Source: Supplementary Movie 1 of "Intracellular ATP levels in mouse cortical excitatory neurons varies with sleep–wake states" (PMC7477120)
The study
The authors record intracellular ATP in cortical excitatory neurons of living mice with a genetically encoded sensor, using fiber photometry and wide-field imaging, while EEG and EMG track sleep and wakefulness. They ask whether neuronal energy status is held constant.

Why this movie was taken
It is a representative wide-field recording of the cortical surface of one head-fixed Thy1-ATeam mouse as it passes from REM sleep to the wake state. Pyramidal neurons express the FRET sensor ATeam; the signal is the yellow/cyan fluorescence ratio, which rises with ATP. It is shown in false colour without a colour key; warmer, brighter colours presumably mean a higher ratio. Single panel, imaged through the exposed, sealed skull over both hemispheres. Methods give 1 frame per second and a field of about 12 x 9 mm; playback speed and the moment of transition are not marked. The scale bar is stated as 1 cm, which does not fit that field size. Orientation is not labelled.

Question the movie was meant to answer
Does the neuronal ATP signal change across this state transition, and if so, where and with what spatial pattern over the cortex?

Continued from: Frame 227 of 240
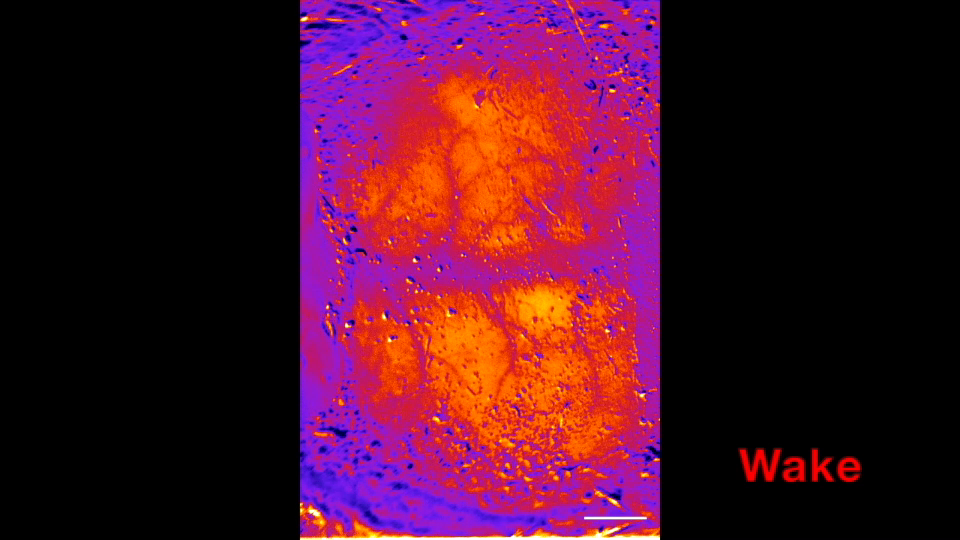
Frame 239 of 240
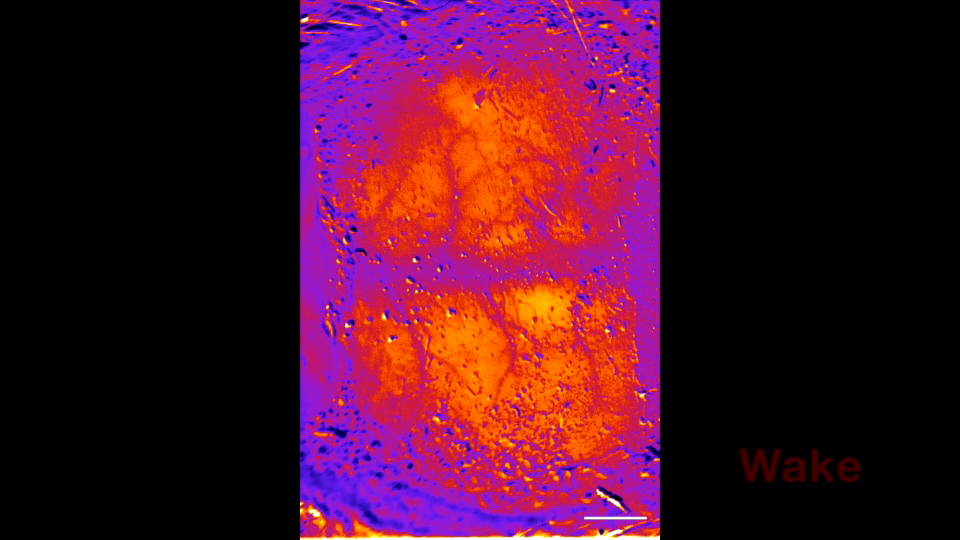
The pyramidal neurons hold their ATP signal at the wake plateau to the end of the clip. The midline patch stays highest, and both hemispheres keep their territories, with only flicker. The "Wake" label fades because the clip is ending, so it does not mark a new brain state. A hair-like streak at the field edge shifts again while the vessels stay put, so any movement of fur or whiskers still costs the cortex no visible ATP.

Across the movie, the signal falls early in REM, stays low with small swings, and then rises on waking by about three times that early fall, to a level above the start. The rise covers both hemispheres and reaches the end of the cortex with the patch several frames late. This fits a state-dependent balance point between synthesis and demand, lower in REM and higher in waking. Blood volume and pH remain rivals, and haemodynamic controls would be needed to settle how much of the change is ATP.

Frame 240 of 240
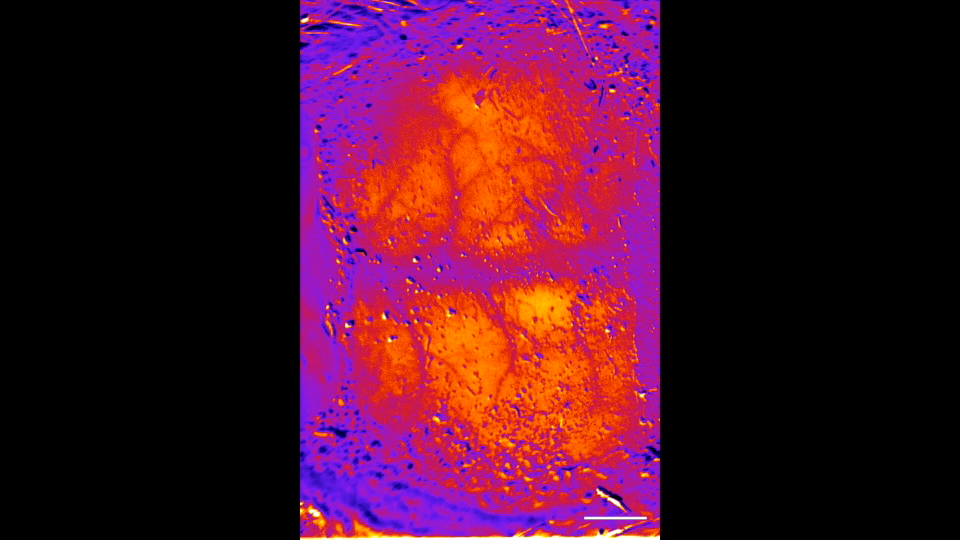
The pyramidal neurons keep their ATP signal unchanged in this last frame step. Both hemispheres hold their territories at the wake level, and the patch beside the midline stays highest. Only the "Wake" label disappears, completing its fade, so no new brain state is implied.

One step adds little, but the clip ends with ATP synthesis and use still apparently balanced in waking neurons. If each frame is one second, the scored wake period lasts under two minutes, most of it on the plateau. That is long enough to show that the recovery from REM was sustained and not a passing surge. It is too short to show where waking ATP finally settles if fuel supply, respiration and blood flow keep adjusting over minutes.

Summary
Cortical pyramidal neurons spend ATP mainly on pumping ions and rebuild it by glycolysis and respiration; ATeam reports the resulting balance. In scored REM sleep the ratio fell in both hemispheres, mostly between frames 9 and 20. It then stayed low, with brief bilateral lifts near frames 56 and 94 and a gradual late slide to frame 130. A slight upturn began before the "Wake" label appeared at frame 136. The ratio then rose fast, was half recovered by about frame 140 and nearly level by about 155. The rise was about three times the early REM fall and held to the end. If one frame is one recorded second, recovery took about twenty seconds. Synthesis probably nearly tracks use, with a lower balance point in REM and a higher one in waking. The movie cannot identify the mechanism.

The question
Answered for the signal, not for its cause. The ATP signal changes clearly across the transition, from low in REM to high in waking. The change is broad and bilateral. It covers the central and lateral territories and is largest in the patch beside the midline. The midline strip rises too, perhaps by light scattered from adjoining cortex, while surrounding tissue changes little. The regional order is kept, but timing is graded: the cortex at the patch's end passes its midpoint about six frames after the leading central and lateral areas, on both sides. The paper's REM-to-non-REM movie also shows a low ratio in REM that recovers as REM ends, so the drop belongs to REM and not to bleaching. Haemoglobin remains the main rival. In other work REM blood volume builds over tens of seconds and reverses within seconds of waking (PMC7758068), and blood artefacts can survive in FRET ratios (PMC9084224). The vessel tracks keep their visible width, but blurred imaging could not show small arterioles. This is one transition in one mouse, and the colour scale has no key.

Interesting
First, the waking ratio exceeds the ratio at frame 1, in both hemispheres. Neurons may already have been below their waking level when the clip began, or arousal may overshoot. Sure of the difference, unsure of the reason. Longer recordings spanning NREM, REM and wake would tell.

Second, recovery is staged. A fast step begins in the central and lateral cortex, and the cortex at the patch's end, which also lost most in late REM, follows. In other work retrosplenial and visual cortex are relatively most active in REM and motor cortex in waking (PMC9653484), so the late end might be posterior, but orientation is not labelled. A regional difference in blood outflow could give the same order. Sure of the order, unsure of the cause. Atlas registration with simultaneous haemoglobin imaging would test it.

Third, the patch beside the midline stays highest in both states, without an equal partner in the other hemisphere. A similar patch appears in the REM-to-non-REM movie but not in the non-REM-to-REM one. It could reflect uneven expression or optics rather than higher ATP. Sure of the pattern, unsure of the cause. Expression mapping and in vivo calibration in several mice would test it.

